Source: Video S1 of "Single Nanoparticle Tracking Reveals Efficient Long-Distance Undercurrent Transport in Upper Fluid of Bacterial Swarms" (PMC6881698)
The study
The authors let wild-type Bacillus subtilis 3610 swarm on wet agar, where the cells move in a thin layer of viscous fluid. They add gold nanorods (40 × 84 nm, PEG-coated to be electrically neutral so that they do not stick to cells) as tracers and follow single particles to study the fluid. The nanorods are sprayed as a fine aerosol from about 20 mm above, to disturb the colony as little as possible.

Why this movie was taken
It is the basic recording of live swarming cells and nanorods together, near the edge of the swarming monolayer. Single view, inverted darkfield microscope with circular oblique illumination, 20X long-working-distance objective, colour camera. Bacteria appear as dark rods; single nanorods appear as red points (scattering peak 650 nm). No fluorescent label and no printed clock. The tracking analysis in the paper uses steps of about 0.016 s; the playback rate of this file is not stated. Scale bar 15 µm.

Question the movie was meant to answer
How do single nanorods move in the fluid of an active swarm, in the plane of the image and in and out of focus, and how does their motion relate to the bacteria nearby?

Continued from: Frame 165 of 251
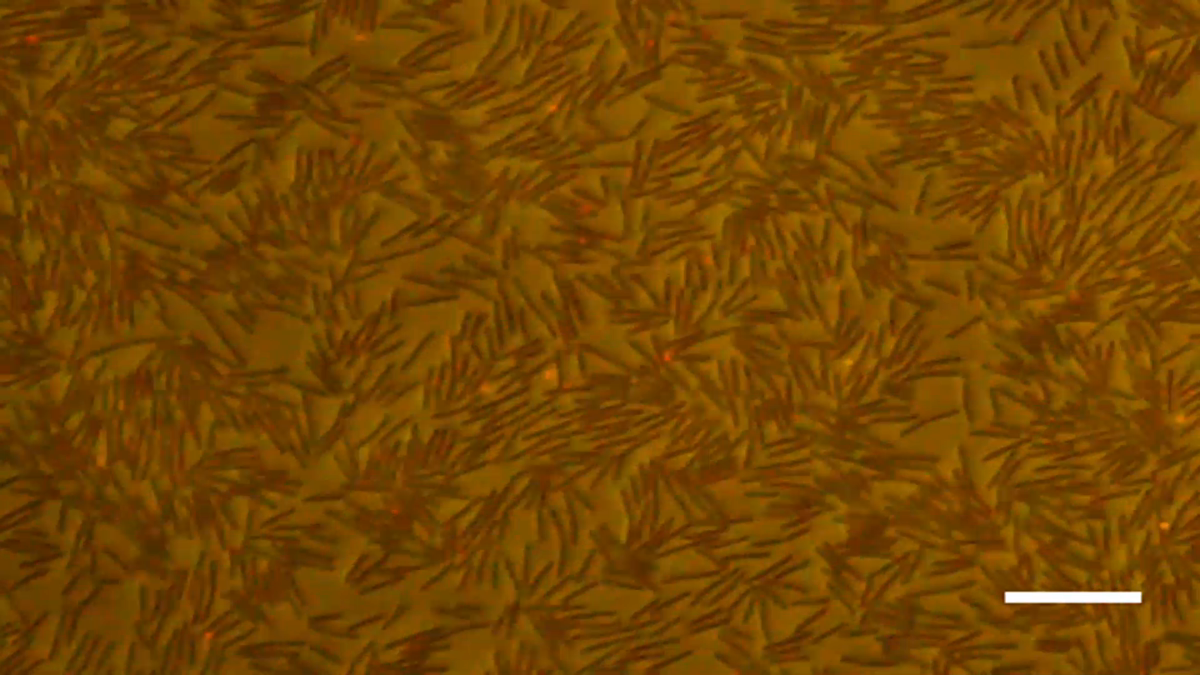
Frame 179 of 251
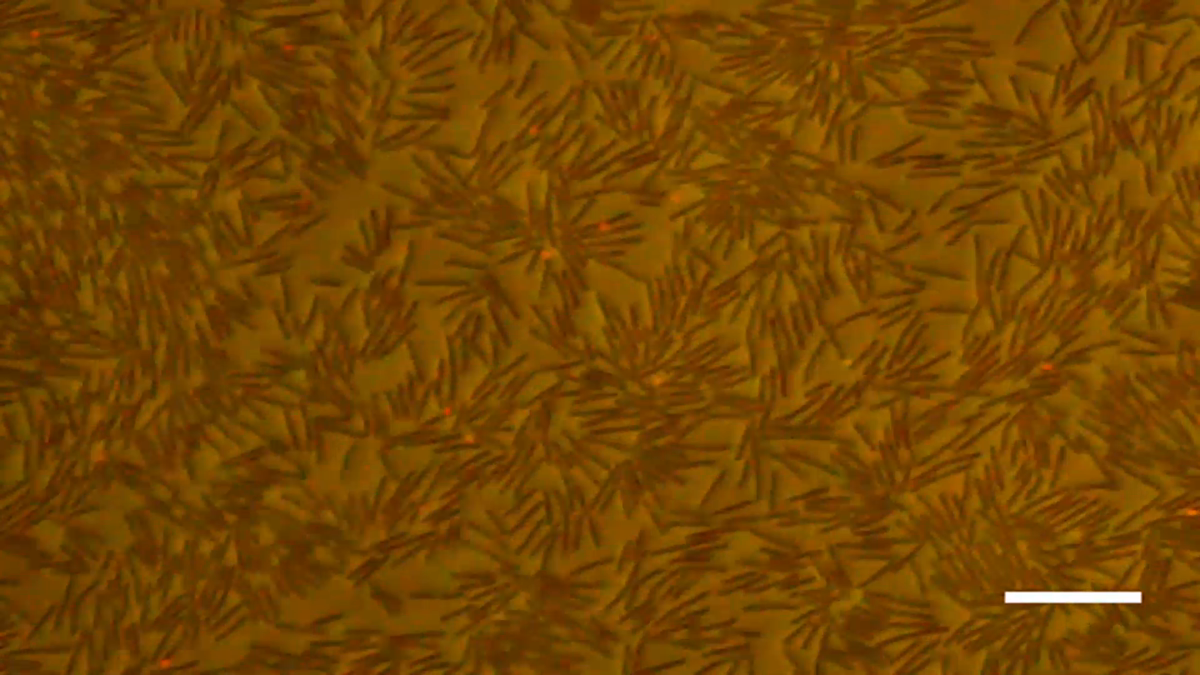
The swarm is turning a radial fan at right into a moving raft, and a nanorod at its focus is carried along. Cells still converge on the fan's focus through about frame 172. By frames 174–179 most lie obliquely parallel, and cells have filled much of the fluid pocket below and to the left. The nanorod travels about 8 µm along a bending path, slowing after frame 177. Its pace, about 0.6 µm per frame, is close to the roughly 0.5 µm per frame mean motion of the cells around it, and both head mainly the same way, so tracer and cells probably ride one local current. A convergence point need not be stagnant.

Local flow switches elsewhere. A nanorod at lower left barely moves until frame 174, then covers 4–5 µm in five frames. If identities hold, the lower central pair closes again, from about 7 to 4 µm, as the trailing member moves about 11 µm and its partner 5 µm. The upper central pair probably opens to 7 µm. The fixed point right of centre and the nanorod stopped near the upper-left corner both remain in place, while a new radial cluster gathers near the top, right of centre.

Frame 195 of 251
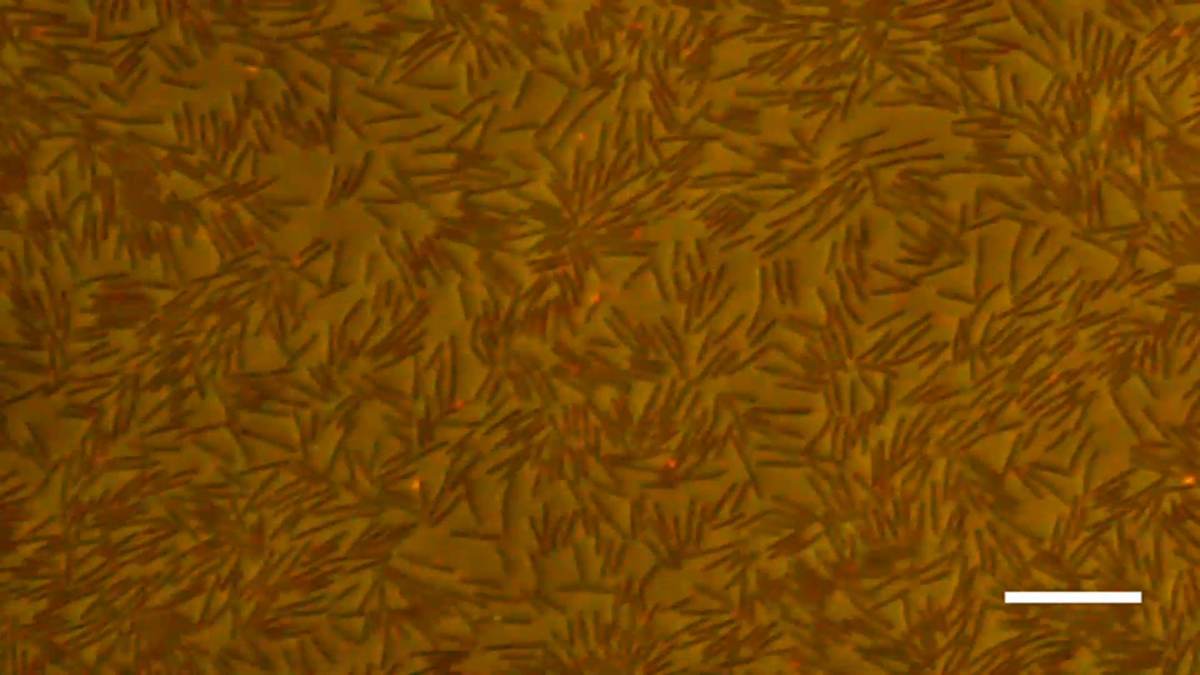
The swarm's raft at right stays aligned but stops travelling, and the nanorod it had carried stalls with it. Obliquely parallel cells surround this tracer by frame 187 and remain to frame 195, yet their mean motion has fallen from about 0.5 to below 0.1 µm per frame and the tracer stays within about 1.5 µm. Alignment alone therefore does not guarantee transport. The cells have not frozen, so motions in opposite ways along the same axis may largely cancel. A nanorod nearer the edge moves about 3 µm, then reverses around frame 184.

A radial cluster at the centre persists throughout, and a nanorod at the edge of its hub stays within about 3 µm, probably held where flows between the cells oppose one another. The lower central pair separates from about 4 to 10 µm: one member barely moves while its partner, mostly after frame 184, is carried 7–8 µm. Another, just to their right, travels about 9 µm on a steady heading.

Crowding at left thins into distinct cells and fluid pockets, with an oblique raft below, probably as cells spread out. One point there keeps its position as cells rearrange, so it too is probably attached.

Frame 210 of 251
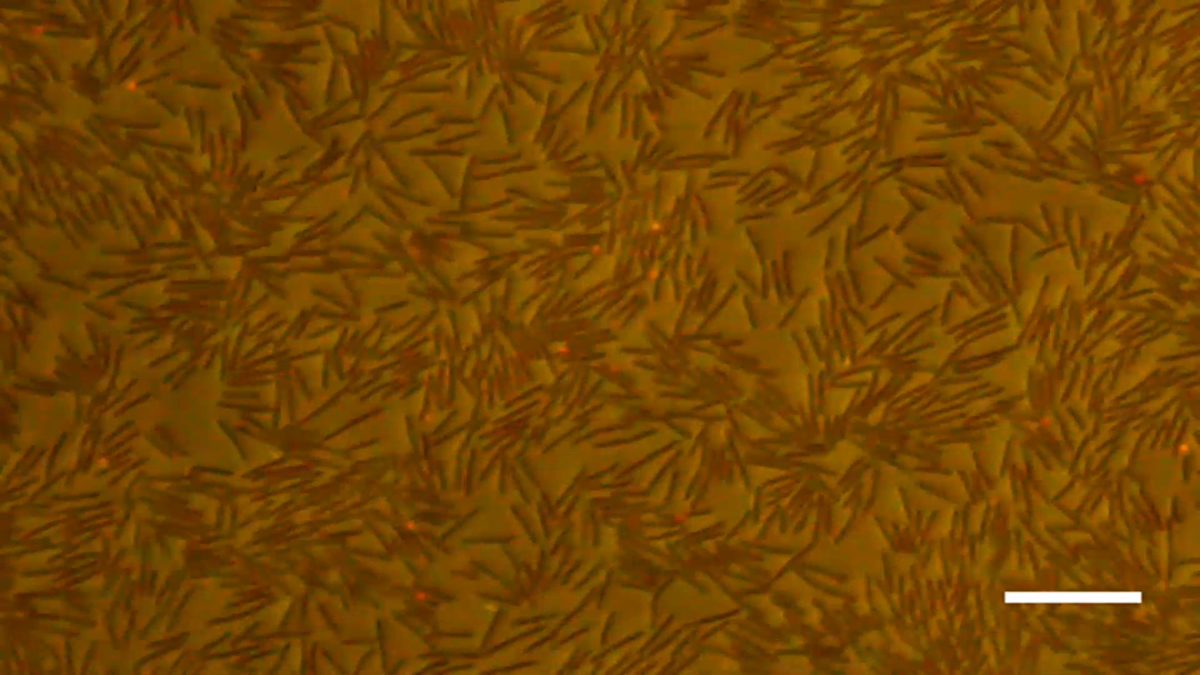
The swarm's long-lived central radial cluster finally breaks up, and its raft at right loosens too. Cells still radiate from the central focus at frame 200, but soon realign into small rafts, while others converge into a new fan right of centre from about frame 203. If its identity holds, the nanorod held at the central hub then moves off 4–5 µm, so its hold ends with the cluster. The nanorod stalled in the right-hand raft stays within about 2 µm to frame 200, then drifts about 5 µm as surrounding cells turn away from their shared axis. It moves about 0.4 µm per frame while the mean motion of nearby cells stays near 0.1, so a current between cells, rather than the raft as a whole, probably carries it.

Flow also changes pace and direction elsewhere. Near the upper left, a nanorod moves 2–3 µm by frame 200, then about 11 µm on a nearly steady heading. At upper right, another becomes distinct by frame 200, perhaps through depth or rotation; it reverses around frame 203 and moves 4–5 µm toward the near edge, with cells crowded beside it and a fluid lane opening below. The fixed points at left have not moved, so these displacements are not drift of the whole field.

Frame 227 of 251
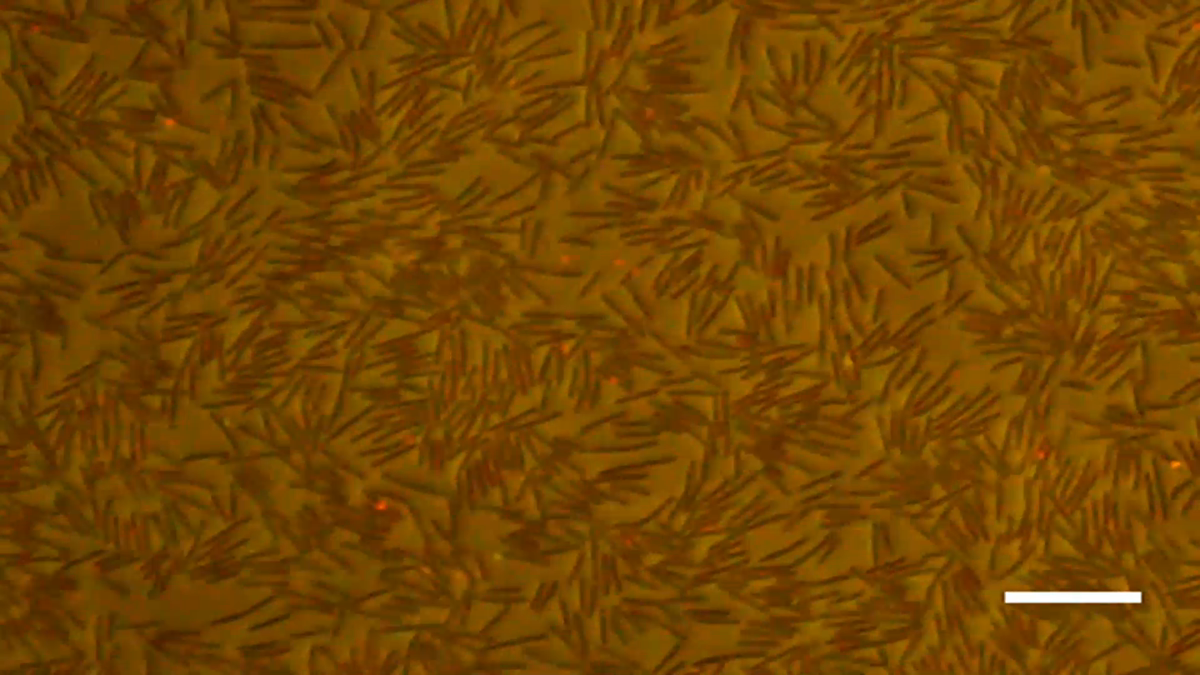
The swarm forms another radial cluster at right: cells begin converging on one focus by about frame 219 and form a large cluster by frames 224–227, with a fluid pocket beside it. The earlier right-of-centre fan meanwhile loosens into rafts.

Flow around the new cluster is uneven. The upper-right nanorod turns back from the near edge and, after moving only about 1 µm by frame 216, travels roughly 9 µm on a fairly steady heading past the cluster's far side, probably because incoming rafts redirected the fluid. Below the cluster, the nanorod released from the stalled raft drifts 2–3 µm, then stays within about 1 µm until frame 224. Its neighbour nearer the edge moves 2–3 µm one way by frame 216 and back by frame 219, then nearly stops.

A central nanorod, if its identity holds, likewise goes out 2–3 µm and returns, so reversing currents can cancel net transport. The attached point right of centre remains fixed.

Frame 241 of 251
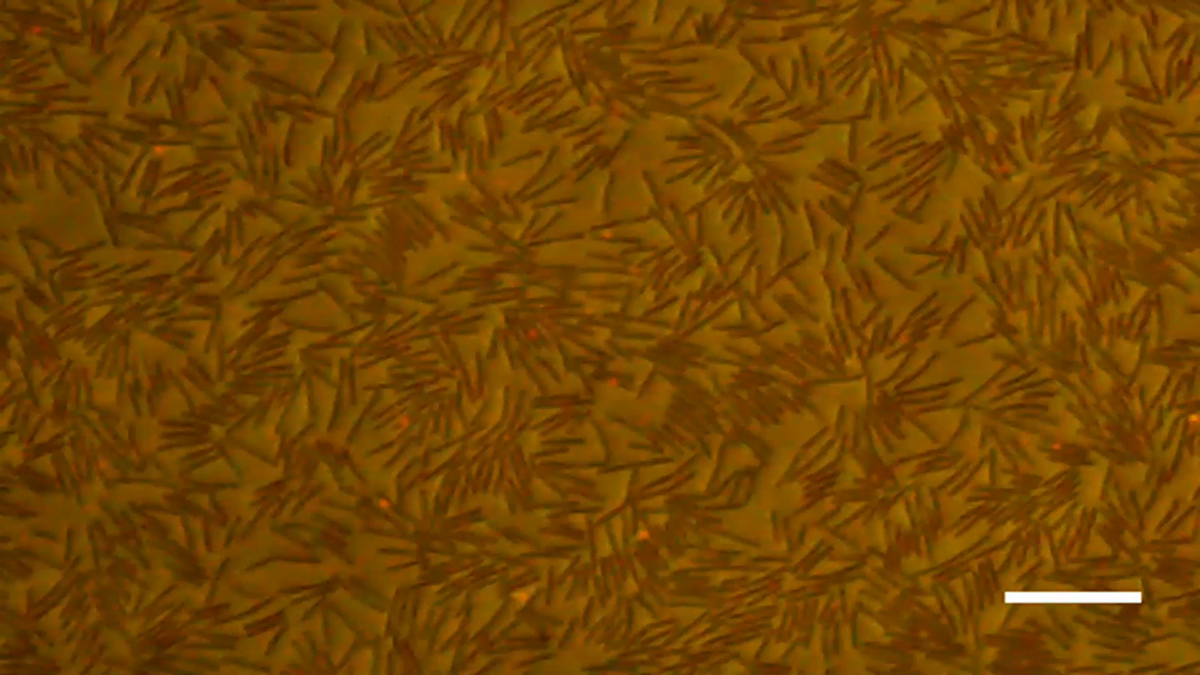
The swarm's most prominent radial cluster shifts from the right to right of centre. The large right-hand cluster loosens from about frame 232, and by frames 236–241 its cells lie in obliquely oriented rafts. Meanwhile cells gather to the left, across a fluid pocket, into a new fan that is clear by frame 236 and persists. It forms right beside the attached point, which does not move even as cells converge, further evidence that it is not suspended in the fluid.

The dissolving cluster does not flush its surroundings evenly. The nanorod nearest the right edge moves inward about 2 µm by frame 232, then reverses and travels roughly 6 µm, probably as the loosened rafts redirect the flow. Its neighbour, 10–15 µm away, drifts 2–3 µm by frame 232 and then stays within about 2 µm. The upper-right nanorod, carried quickly earlier, is nearly still from frame 232.

Elsewhere, stirring is strongly local. Low in the field, left of centre, a nanorod travels about 10 µm on a nearly straight course past the edge of another star of cells, while one about 8 µm from its starting point stays within 1.5 µm. A central nanorod moves 3–4 µm, mostly after frame 234. Activity nearby therefore does not ensure net transport.

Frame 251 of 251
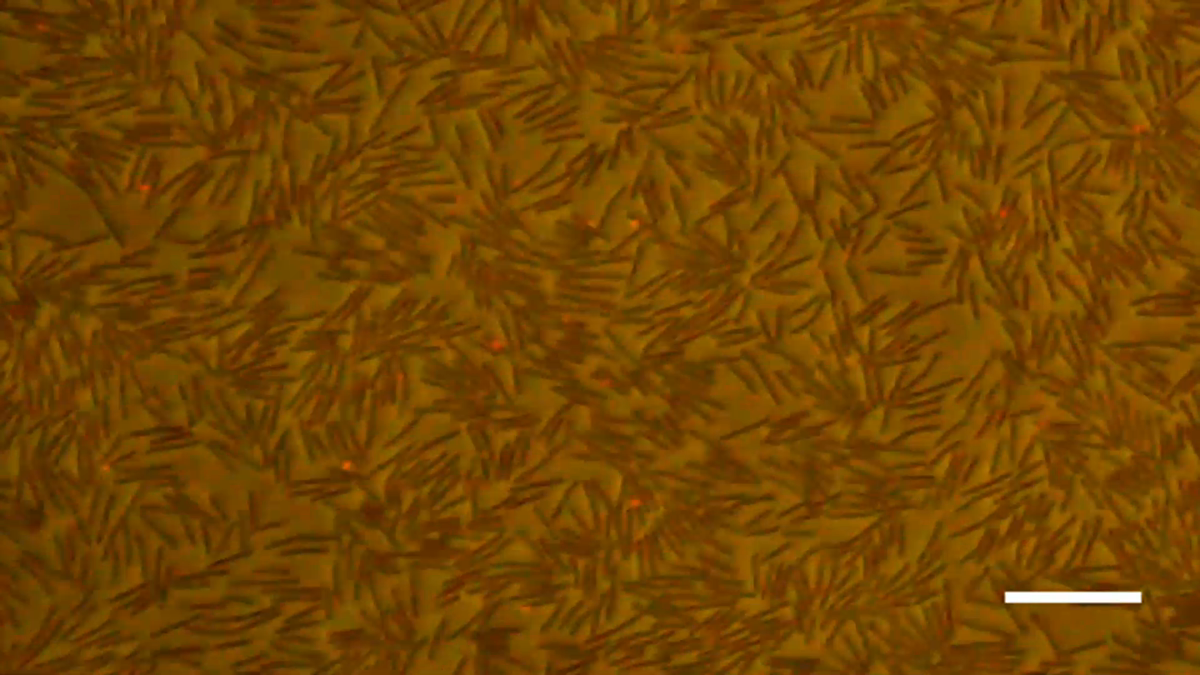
The swarm ends the recording still re-sorting. The fan beside the attached point loosens, while a little toward the centre cells converge into a new radial cluster, clear by frame 246 and still present at frame 251. The attached point holds its place throughout, so it outlasts both the making and the undoing of that fan.

Flow picks up around several nanorods. The upper-right one, nearly still before, is carried 4–5 µm, and one at lower left moves about 6 µm on a steady heading, slowing after frame 248. Near the new cluster, one tracer curves through about 6 µm while its neighbour moves only 2–3 µm. Another, more than 10 µm further down, stays within 1 µm. Incoming cells probably displace fluid unevenly.

Across the movie, tracers run, stall and reverse with local, short-lived currents. Their motion matches that of cells within about 2 µm and is nearly unrelated to cells 10 µm away, so nearby rafts probably dominate their transport. Fading is less conclusive: it does not follow how open the nearby film is, and points that never move flicker as much, so depth, rotation and imaging noise remain possible.

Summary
*Bacillus subtilis* swarmers share a thin fluid film. In other work, this species about doubles its flagella when swarming (PMC7298715); thrust drives each cell, and collisions plus shared flow align neighbours. Here cells repeatedly form rafts, meet in radial clusters, and disperse, while density stays constant and fluid pockets open and close. A fan persists for about 14 of the first 21 frames. A 25 µm aligned band forms by frame 47 and breaks up from frame 57. Several foci coexist around frames 85–116. Most clear clusters last about 10 frames, but a central one lasts about 35 (168–202). Cells inside clusters change places about as fast as elsewhere, with no net inflow.

This motion stirs the film unevenly. Neutral nanorods run, stall, turn and reverse: one covers about 18 µm by frame 21, while others move 1–2 µm in similar intervals. If steps are 0.016 s, which is unconfirmed, the movie spans about 4 s and the swarm reorganizes within fractions of a second.

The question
In the plane, the movie answers. Nanorods travel on persistent, turning paths: their mean squared displacement grows as roughly time to the power 1.5–1.6 over 2–16 frames, faster than diffusion, and memory of heading fades to about a fifth within 12 frames. Pairs separate, approach and separate again (1–35, 149–179).

The relation to bacteria is real and short-ranged. Nanorod velocity correlates with the mean velocity of cells within about 2 µm (about 0.65, against 0.1–0.2 for mismatched times), falling to 0.3 at 5–7 µm and below 0.1 beyond 10 µm. One tracer moves about 8 µm with the cells as a fan becomes a raft (165–179), then stalls when that raft's net motion stops (179–195). Tracers are also held at cluster hubs and released (about 50–69 and 176–202). Slow moments match the cells poorly, so fluid between cells also matters.

Motion in and out of focus is not settled. Brightness does not follow how open the nearby film is, and unmoving points flicker as much as moving ones, so fading alone is not evidence of depth change.

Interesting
1. Some tracers stay 1–3 µm from cluster hubs for about 20 frames, then leave as the flow changes. Hubs may be stagnation points between opposed flows. Confidence is moderate: two cases are clear, but flow inside hubs is unresolved. Label flagella to learn swimming polarity, and map many tracers around clusters.

2. Single-frame scatter of the nanorods, corrected with unmoving points, implies at most about 3 µm² per second if steps are 0.016 s, below the roughly 7 estimated for such a particle in water. The fluid could be more viscous or the tracers confined. Confidence is low, since timing is uncertain and compression may smooth positions. Measure tracer diffusion in cell-free swarm fluid and beside immobilized cells.

3. Two points never move. The one right of centre scatters relatively more at shorter wavelengths than most mobile nanorods, so it may be a speck or aggregate. A third, near the upper-left corner and nanorod-like, drifts until about frame 142 and then stops, so neutral coating may not fully prevent sticking. Confidence is moderate for the arrest, low for its cause. Scattering spectra and longer recordings would test this.

